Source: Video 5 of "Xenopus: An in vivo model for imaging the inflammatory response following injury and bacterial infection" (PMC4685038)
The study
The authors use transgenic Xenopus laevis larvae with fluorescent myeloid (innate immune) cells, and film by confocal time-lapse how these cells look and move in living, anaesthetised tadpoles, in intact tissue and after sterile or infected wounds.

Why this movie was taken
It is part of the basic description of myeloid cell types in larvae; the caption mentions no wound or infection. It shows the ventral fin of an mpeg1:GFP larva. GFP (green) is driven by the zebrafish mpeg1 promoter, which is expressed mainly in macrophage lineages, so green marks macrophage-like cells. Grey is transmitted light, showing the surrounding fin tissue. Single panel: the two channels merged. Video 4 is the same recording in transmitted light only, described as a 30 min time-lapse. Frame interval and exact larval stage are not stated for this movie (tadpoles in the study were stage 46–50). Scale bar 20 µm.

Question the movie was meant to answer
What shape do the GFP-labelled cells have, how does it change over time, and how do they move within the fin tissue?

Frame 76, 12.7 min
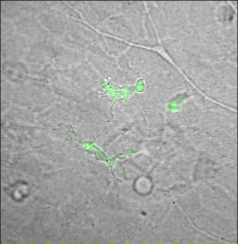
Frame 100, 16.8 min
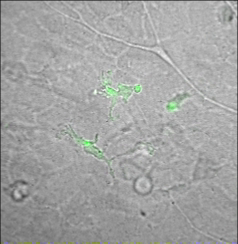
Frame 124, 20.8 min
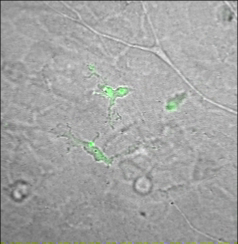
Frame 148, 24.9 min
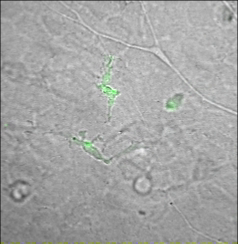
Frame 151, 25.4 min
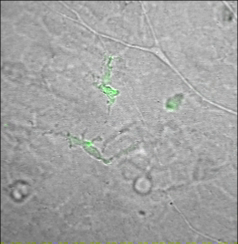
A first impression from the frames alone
A tissue-fixed bright node starts near the front and ends near the rear as the cell passes through it. Seen: the bead begins as the outermost dense part of the cell at 2.5-6 min, then holds nearly the same place from about 12 to 28.5 min. In that time the label behind it drains away and a new labelled sheet fills beyond it. It moves only in the last 1.5 min, when it lies near the tail. The notes call the bead mobile cytoplasm moving with the front, and do not draw out this front-to-rear inversion. Inference: it may mark a fixed site, such as a strong adhesion, a narrow gap in the matrix or a place where the cell crosses between layers, with the cell pouring through. It could also be the thick region around the nucleus, in which case the nucleus would lag behind the redistributed cytoplasm. GFP brightness partly reports thickness, so the bead need not be a concentrated organelle.

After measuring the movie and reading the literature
Macrophages pour past spots fixed in tissue
In one living tadpole fin, both of the two macrophages seen crawling kept a bright spot still for about 16 to 18 minutes while most of the cell shifted from one side of it to the other, but what holds the spot in place was not tested.

The cause could not be tested. The movie has no nuclear, adhesion or matrix label and no single planes, and averaged transmitted light showed no resolvable structure where the spots had been or would be. What follows is behaviour in two crawling cells of one animal.

The first reader saw that the brightest spot in the lower macrophage starts toward the front and ends toward the tail without seeming to move. This is right for the middle of the movie. The file shows each image three times, giving 60 time points about 30 s apart. After correcting tissue drift, the bead travels forward at 1.7 um/min until about 10 min, then stays within 2.3 um of one place until 28 min while the centre of the label moves 17 um. Label ahead of it rises from almost none to 54% and label behind falls from about 80% to 10%; most of this reversal comes late, after 24.5 min, and the rear refills once at 19-20 min. The bead wanders about 3 um and its steps correlate 0.4-0.45 with the centroid, so it is not entirely independent of the cell. Fading matches a nearly still third cell. The bead is clipped until about 25 min, so brightness is not used.

The upper macrophage gives the second case. Node D holds within 1.4 um from 8 to 24 min while old-side label falls from 72% to 1% and new-side label rises from 1% to 49% by 27 min. A second spot merges with D late. So the swap is 2 of 2 crawling cells.

One dark granule in the lower cell passes the bead at 23-24 min and runs ahead at 5-7 um/min. This shows contents passing the spot, in one cell and on a hand-seeded track.

I favour stepwise movement between temporary holding sites, at about 50%. Against it, the lower bead itself travelled before stopping, and a sequence in which the tail lets go and then the spot lets go fits only 1 of 2 cells. A stalled nucleus remains possible for the lower bead (about 30%). In the upper cell two bright nodes coexist, so at least one is not a nucleus.

The source paper uses this recording to describe multiple lamellipodia; Fig. 1 shows one still. The nearest paper opened reports zebrafish fin macrophages residing at fixed keratinocyte junctions. What may be new is the front-to-rear swap and granule passage. No independent movie gives a clean repeat: 0 of 3, one loose analogue by eye and two too coarse.

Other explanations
Nucleus or thick perinuclear region that stalls while cytoplasm redistributes (about 30%). For: the lower bead behaves as one object that moves, stops and moves; free GFP marks thickness; a nucleus would also lag to the rear. Against: compact area about 25 px, roughly 3.5 um across, which I judge small for a nucleus, though clipping and projection make size unsure; a larger oval body lies behind it at 17-24 min and later drains; the upper cell has two bright nodes at once (C and D, 7-16.5 min), so at least one is not the nucleus. Not excluded for the lower bead.
Crossing between tissue layers seen end-on in the z-projection (about 13%). For: dark refractile spot at the same place, layer-dependent drift. Against: does not explain the moving bead at 3-8 min. No z data.
Phagosome or other inclusion (about 5%). Against: bright in cytoplasmic GFP, while a true dark granule moves separately past it.
Drift, bleaching, clipping or repeated frames (about 2%). Against: registration by two landmark sets, within-frame shares and transmitted light agree.

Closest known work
Nearest: PMC12757058 (opened): mpeg1 macrophages in zebrafish tail fin branch along polygonal basal keratinocytes and span several fixed junctions; inter-junction distance and residency time are plotted. Same: branched fin macrophages with several tissue-fixed nodes, residence then exit. Left as new: a GFP-dense spot that swaps from front side to rear side (2 of 2 cells) and a granule passing it (1 cell). I could not show that the Xenopus sites are cell vertices, and I did not see that paper's figures or movies, which may show the same swap.
PMC12307229 (opened): dendritic cells form a central actin pool in constrictions. Same: bright site passed by the cell. Differs: LifeAct actin, channels and gels.
PMC12516128 (opened): zebrafish Langerhans cells, cell body and MTOC move together; no held spot in the passages read.
PMC7490296, PMC11790904 (abstracts only): neurons extend a process and then jump the soma. PMC6391022 (abstract only): cytoplasm inflow into blebs.
PMC5702045: tried, not in the open collection.

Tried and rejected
Drift as the cause of the hold: rejected, holds after two registrations. Bleaching as the cause of rear draining: explains total loss, not the reversed shares. Tripled frames: corrected. Peak brightness as a measure: rejected, clipped. Lattice, strand or pore at the sites: not resolved and not a valid negative. Matching mmc4 to the main movie by one fixed shift: failed beyond about 5 min because of drift, so the printed clock was used; the two files drift in opposite directions, so one has probably been realigned. The hold is seen in both. Tail release licensing node release: dropped, 1 of 2 cells. Tracking in mmc3, mmc7 and mmc13: not done (looked at by eye).

